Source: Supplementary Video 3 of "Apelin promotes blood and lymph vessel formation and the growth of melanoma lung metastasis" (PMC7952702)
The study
The authors stably transfect mouse B16 and human A375 melanoma cells with an apelin-encoding vector or a control vector. Apelin is a peptide ligand of the APJ receptor. They compare the cells' behaviour in culture and in mice.

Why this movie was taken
It is part of the 3D invasion assay. Single B16 cells were mixed into collagen I gel (1.7 mg/ml, 30,000 cells/ml) and filmed by time-lapse phase contrast with a 10x objective; there is no fluorescent marker. Left panel: B16-Mock (empty vector). Right panel: B16-Ap (overexpressing mouse apelin). The printed clock runs from 0 h to 119 h. The methods give one image every 10 min for 3 days, which is shorter than the clock, so the interval between movie frames is not certain. Scale bar 100 µm.

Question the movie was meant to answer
How do single B16 cells and their progeny behave in a collagen gel over several days, and does apelin overexpression make any difference?

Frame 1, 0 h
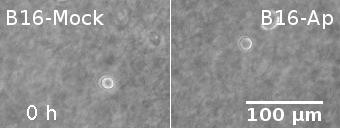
Single B16 melanoma cells sit embedded in a collagen I network, a simplified stand-in for the dermal matrix a melanoma must cross. To move here, a cell has to grip fibrils, mainly through integrins, push out actin-driven protrusions, pull with actomyosin, and either squeeze through the pores or cut fibrils with proteases. To grow, it must divide in confinement, and its daughters then either stay together as a colony or disperse. The experiment asks whether forced apelin secretion shifts that balance. Apelin signals through APJ, a G-protein-coupled receptor, so it could act back on the secreting cell or on its neighbours, provided B16 cells carry the receptor, which this movie cannot show.

At 0 h both lines are in the same starting state. The Mock cell and the B16-Ap cell are each alone, round and about 15 µm across, with smooth, phase-bright edges and no visible protrusions. This is the shape of cells recently detached and suspended in gel, their cortex under tension and adhesions to collagen probably still few. A second rounded B16-Ap cell lies close by, partly hidden by the label, and could later be confused with progeny. Nothing yet separates the genotypes, and one followed cell per condition can only illustrate a difference.

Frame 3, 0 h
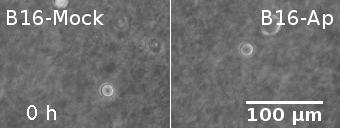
Neither melanoma cell has begun to invade. Both stay single, round and smooth-edged, with no protrusion and no sign of division, so their actomyosin cortex is probably still holding them spherical before they get a firm grip on the collagen. Both cells are displaced by roughly 8–10 µm, but this is not migration: in the Mock gel the out-of-focus bodies and the darker patch move the same way by about the same amount, and in the B16-Ap gel the second cell moves along with the first. The gel is probably settling or warming, or the stage is shifting, and the cells are carried passively. Early displacement therefore can't be read as motility in either line.

The same shift brings another bright, rounded body, probably a cell, to the edge of the Mock field, so neighbours could be mistaken for progeny in both conditions. With the clock still at 0 h, no apelin effect is visible.

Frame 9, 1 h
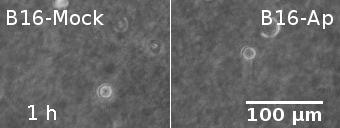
The B16-Ap cell is starting to move through its surroundings, while the Mock cell stays nearly still. Both are single and round, and neither divides. The B16-Ap cell shifts another 5–6 µm, but the gel around it moves only about 1 µm and its larger neighbour hardly moves at all, so most of this displacement is its own or comes from a very local pull on the matrix. A faint thin line now runs into the collagen on the side it is moving toward, probably the first process. If so, integrins have already engaged some fibrils and actomyosin is pulling, with little or no lag after embedding.

The Mock cell moves about 2–3 µm, not quite in step with the bodies around it, and shows no process. That could be slight local settling or a focus effect, and without any shape change it is weak evidence for motility. The second, offset rim now seen around both cells is most likely defocus, not blebbing or membrane spreading. One cell per line cannot tie this early difference to apelin.

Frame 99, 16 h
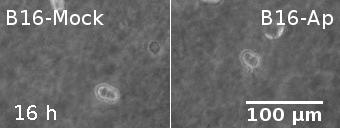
Both melanoma cells have divided, but the B16-Ap cell gripped the collagen first. From 1 to 5 h it carries a thin process, up to about 20–25 µm long, and moves about 12 µm toward that side while the gel around it shifts by only about 1 µm, so it is probably pulling on fibrils. The process fades and returns until about 10 h. By 11 h the cell has lost it and rounded up, then cleaves within the hour, as expected if a cell takes down its adhesions to enter mitosis. The Mock cell sends out no process, shifts only about 4 µm, stays round through 7 h and is a pair by 8 h. The gap of about 3 h between divisions may only reflect different starting phases of the cycle.

The daughters stay together in both lines. The Mock sisters press into a smooth, still oval with a faint furrow. The B16-Ap sisters are more restless: short processes come and go at both ends around 14–16 h, and the pair shifts back and forth by up to 10 µm.

Bright Mock cells at the field edge elongate, round up and leave between about 4 and 13 h. They are not progeny, and they show that Mock cells can move in this gel.

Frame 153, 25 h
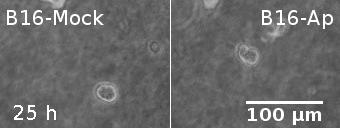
The B16-Ap pair keeps probing the collagen on changing sides, while the Mock pair stays compact. As the last process on one side disappears, the pair shifts about 10 µm the opposite way between 16 and 17 h while its neighbour does not follow, then shows a thin process roughly 15–20 µm long on the side it has moved to. Letting go on one side and gripping on the other would produce such a shift. That process is gone by 19 h. Fainter ones flicker on several sides from 20 h, including one reaching out from the opposite side at 23–24 h, and the pair moves only a few micrometres back and forth. Such processes are probably actin-driven, holding fibrils briefly before retracting without stable adhesion.

The B16-Ap outline rounds up from 19 to 23 h, then regains a cleft, most simply sisters repacking or rotating over each other, though a new division can't be excluded. The Mock cells become clearly two-lobed at 23 h, pinch off a small lobe for a moment around 24 h and are compact again by 25 h, without visible processes. This fits an apelin effect on protrusion, but with one pair each it could be chance.

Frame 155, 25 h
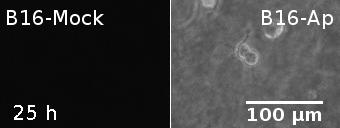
The B16-Ap pair is probing the matrix again. Within the same clock hour, one of the sisters has put out a thin, slightly bent process roughly 15–20 µm long, while the two cell bodies stay in place. It is probably an actin-driven extension testing or gripping collagen fibrils, without enough traction yet to pull the pair along. It angles toward the side where the neighbour lies but doesn't reach it, and one process cannot show attraction.

The sisters are also more distinctly separated, as two rounded lobes with a deep furrow between them. This supports repacking of the existing pair over a new division, since no third cell is visible. The neighbour now shows a smooth, curved edge where it looked irregular before, perhaps from rounding up, though a focus change could contribute.

The Mock image is blank here, so it gives no evidence about those cells and this moment offers no comparison for apelin.

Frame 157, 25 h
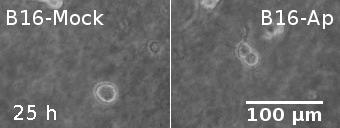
The B16-Ap pair is still probing rather than travelling. The same sister keeps its thin process in the gel, but it now looks fainter and straighter and points a little away from the neighbour, while a second, shorter one shows on another side of that sister. Both cell bodies and the furrow between them hold their places. A process that swings this quickly probably has no firm, load-bearing grip on collagen, and its change of angle further weakens any idea of attraction to the neighbour. That neighbour has lost its smooth, curved edge and looks irregular again, so its rounding was at most brief, or a focus effect, and gives no support for entry into mitosis.

With the Mock image back, its cells form a nearly circular body roughly 25 µm across, with no clear furrow or process. If these are the same cells, the sisters are probably tightly packed or overlapping in depth; the defocused rim could hide a boundary. The contrast in protrusion persists, but still rests on one pair per line.

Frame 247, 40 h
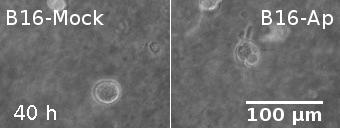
Both B16 clusters are growing in place, and of the two only the B16-Ap cluster sends processes into the collagen. The Mock body separates into two rounded lobes by 28 h, closes into an oval, and by 38–40 h is a smooth sphere about 30 µm across, up from roughly 25 µm. This could be sisters rounding and repacking or another division; overlap in depth prevents a count. Re-compaction suggests that cohesion, or confinement by the gel, outweighs pull on the matrix.

The B16-Ap pair loses its process by 27 h and compacts, then from about 33 h becomes a larger body with a smaller rounded lobe, possibly a third cell. Probing resumes at once: a process holds on one side from about 34 to 37 h, a forked one leaves the smaller lobe around 35 h, and by 40 h two thin parallel lines reach about 20 µm from another side, either two processes or the edges of one. A site kept for hours suggests longer-lived grip than before, yet the cluster does not travel. The neighbour stretches into a curved spindle around 30 h before blurring, and another nearby cell shows a long process at 40 h. If these are B16-Ap cells, protrusion is not unique to the followed pair, though Mock's neighbours also change shape.

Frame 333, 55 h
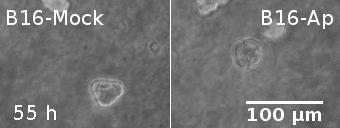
Both B16 clusters keep growing in place, and the B16-Ap cluster largely stops sending out long processes. Its parallel processes are gone by 43 h, and apart from a short one around 49 h it becomes a lumpy, rounded body about 35–40 µm across, with internal boundaries that suggest several packed cells. The Mock cluster briefly probes too: a thin process roughly 10–15 µm long leaves its edge at 47–48 h, changes angle and is gone by 49 h. So the control cells can make such processes, only more rarely. The cluster also reshapes, cleaving at 42–43 h, closing into an oval, becoming clearly two-lobed at 50 h, then a blunt triangle roughly 40 by 35 µm. Division followed by repacking would explain this, with cortical tension and cell-cell contact probably holding the progeny together, though cells overlapping in depth can't be counted.

A curved bright body appears below the B16-Ap neighbour at 42 h, seems to touch it at 44–45 h and fades there by about 46 h. It could be a daughter of the neighbour or a cell passing at another depth. The neighbour then stretches until its tapered end appears to meet the cluster at 47–50 h and shortens away by 55 h, with no merging.

The protrusion contrast is one of frequency here, and neither cluster is invading.

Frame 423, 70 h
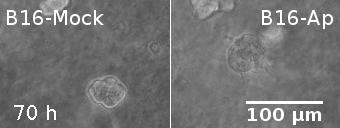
Both B16 clusters keep growing as cohesive colonies, and B16-Ap surface cells still probe the gel now and then. The Mock cluster holds its blunt triangle to about 62 h, bulges a small rounded lobe at 65 h, takes it back in by 67 h and rounds into a scalloped body roughly 50 by 43 µm. A dividing or shifting cell at the surface would explain this, with cell-cell adhesion, cortical tension and the surrounding collagen probably pulling it back into line.

The B16-Ap cluster swells to about 50 µm, with internal boundaries clearest around 67 h, so the two lines are growing similarly. A thin process, roughly 10–15 µm long, runs off one side of its rim at 60–62 h and is gone by 63 h, and small spikes show at other times. By 70 h short projections break the rim at opposite sides, with a hazy extension below the neighbour. These could be surface cells renewing actin-driven probing of collagen, though the haze may be an out-of-focus cell. The neighbour reaches toward the cluster at 57 h, retracts, then lies against it from 65 h. The cluster itself has not travelled, and no cell has clearly left either colony.

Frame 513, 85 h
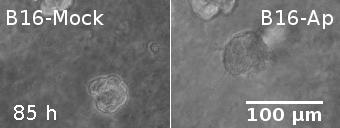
Both colonies are still expanding as cohesive masses, and the roughening of the B16-Ap edge at 70 h has not become invasion. The B16-Ap colony widens steadily from about 50 to 60 µm, filling in the side where the haze lay, while its far edge pushes outward. Division is the likeliest driver, with cells displacing or remodelling the collagen around them. Fine, short projections come and go on its rim, including a thin one at 82 h, so surface cells probably still probe the gel. Its internal boundaries fade, perhaps from cells stacking in depth or from defocus.

The Mock colony rounds up by 75 h, bulges a lobe at 80 h and opens a clear cleft by 85 h, reaching about 52 by 51 µm. Its cells are probably dividing and repacking, with cohesion holding the lobes together.

The B16-Ap outline now looks larger, but depth and cell number are unknown. A curved, elongated body, probably a passing cell, appears away from that colony at 80 h and is gone by 82 h; it was not seen leaving the colony.

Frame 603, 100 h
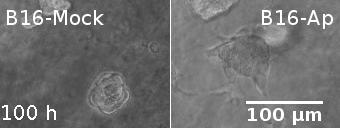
The B16-Ap colony has moved from brief probing to sustained outgrowth into the collagen, while the followed Mock colony stays closed. A fine spike appears at 87 h, and by 90–92 h several processes radiate from different sides, the longest about 35 µm. Its tip widens at 93–94 h, then sends a side branch along the gel from about 95 h, and by 98–100 h the end of this arm has a thickened, star-like shape that looks like a cell body still tied to the colony by thin strands. Unlike the earlier processes these fronts last for hours, so surface cells have probably gained load-bearing adhesions, and one is probably crawling out along its own arm. A separate thin strand enters from the other side at 95 h, and its end approaches the branch around 100 h, so together they resemble one long strand. The rest of the colony edge becomes angular.

The Mock cells close their cleft by 88 h, bulge a small lobe at 94–96 h, and repack into a scalloped mass about 55 µm across, without processes. Elsewhere in the Mock gel an elongated cell appears beside another cluster from about 98 h, partly behind the label. The contrast between the followed colonies fits apelin promoting invasion, but another bright B16-Ap cluster nearby stays largely compact.

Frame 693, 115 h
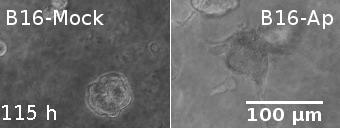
The B16-Ap colony sheds at least one cell into the collagen. The star-shaped body at the end of its arm keeps its place while the strands joining it to the colony thin from 101 to 104 h, becoming a spindle by about 105 h. A second, flared body hangs from the colony on a thin stalk at 105–107 h. The stalk gives way around 108 h, the body rounds up against the spindle, and by 110 h the two lie free as one form about 35 µm long, some 15 µm from the colony. The second body could be another cell or a large retracting piece of the first. Losing cell contacts while keeping grip on fibrils would produce this, though overlap in depth can't be ruled out.

The colony's tapered lower process persists, the side facing away from the neighbour splits into curved strands, and fine spikes fan from the upper edge around 107–110 h. The nearby compact B16-Ap cluster now sends out thin processes too.

The followed Mock colony notches at 110 h, shows a small lobe at 112 h, then repacks into a scalloped ball about 60 µm across, without processes. Yet the elongated Mock cell that lay beside another cluster moves away from it, about 40 µm by 108 h, stretching and then rounding up. It may have come from that cluster, so shedding may not be exclusive to B16-Ap.

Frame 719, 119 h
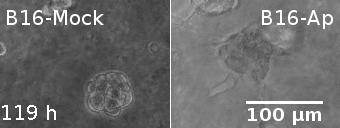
The B16-Ap colony is remodelling its outgrowths rather than sending more cells out. The tapered lower process blunts by 118 h into a rounded, roughly cell-sized lobe, leaving a faint line beyond it, so that arm probably contained a cell body that has partly pulled back. On the side facing away from the neighbour, the gap between strands and core fills in to form a broad, angular edge. The core's earlier narrowing was therefore at least partly reversible. The shed spindle remains outside the colony and lengthens to about 40–45 µm, while thin processes from the colony reach toward its inner end, so it may be regaining contact. It has left the mass but has not yet travelled away from it.

The Mock colony stays about 60 µm across and without processes while its rounded cells rearrange: a cleft crosses it around 117 h and closes, and a small lobe bulges at the end. Both lines proliferated, but of the two followed colonies only the B16-Ap one opened into the collagen. This fits a pro-invasive effect of apelin, although one colony per line cannot establish it or show that APJ is responsible.

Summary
B16 melanoma cells in collagen must divide in confinement, and their progeny either hold together or grip and remodel the matrix to disperse. Both followed cells began at 0 h single, round and about 15 µm across. The first jump was passive, but from 1 to 5 h the B16-Ap cell moved about 12 µm toward a thin process while the Mock cell hardly moved. The Mock cell was a pair by 8 h; the B16-Ap cell lost its process, rounded up and divided late in the 11th hour. The Mock progeny then grew into a cohesive colony about 60 µm across, repeatedly opening clefts or lobes and repacking, with only one brief process seen, at 47–48 h. Adhesion, cortical tension or the gel's resistance probably held it together.

The B16-Ap pair sent out short-lived processes on changing sides to about 42 h, then grew as a rounded colony of about 60 µm by 85 h with only occasional processes. Spikes appeared at 87 h, and one arm, about 35 µm long by 92 h, broadened at its end into a cell-like body that separated from the colony between about 105 and 110 h. From 115 to 119 h some arms retracted and others filled in, and the shed spindle stayed close by.

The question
Partly. Single B16 cells of both lines divide in collagen and form colonies over several days. The 16 h and 40 h frames show both clusters growing, with more probing by the B16-Ap one. At 85 h both are still cohesive. The 119 h frame shows the main difference: a closed, scalloped Mock colony beside an angular B16-Ap colony with outgrowths and a shed spindle. This fits apelin promoting invasive outgrowth, with no obvious growth difference. However, one colony per line was followed, cells can't be counted in depth, and neither apelin secretion nor APJ was tested. Outgrowth does not require added apelin: another Mock-gel cell also moved away from a cluster, and in the companion A375 movie the Mock cells spread and send out processes too. Other work found that B16/BL6 cells express APJ but become more spindle-shaped and migrate more when APJ is deleted (PMC9912982), which does not simply predict a pro-invasive autocrine loop. The movie illustrates an effect without establishing it.

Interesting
1. B16-Ap protrusion came in two phases: brief probing from the first hours, a quieter interval after about 43 h, then sustained outgrowth after 87 h. Outgrowth might require a critical colony size, accumulated apelin or softened collagen. Timing is fairly clear, cause speculative. Test by varying seeding density, adding apelin, or blocking APJ or proteases at set times.

2. The followed Mock colony stayed closed, yet an elongated Mock cell that appeared beside another cluster at about 98 h moved some 40 µm away by 108 h, then rounded up. Cohesion, rather than lack of motility, may limit dispersal. Moderate confidence, since the label hides where that cell came from. Test by tracking labelled cells and disrupting cadherins.

3. The B16-Ap colony seems to shed a cell by stages: an arm extends, its end swells into a cell body, the joining strands thin, and the body is left free at 110 h, still near the colony at 119 h. A second body joined it at about 108 h. Moderate confidence, because the sequence is continuous but seen in projection. Test with clonal colour labels and 3D imaging of cells and collagen.

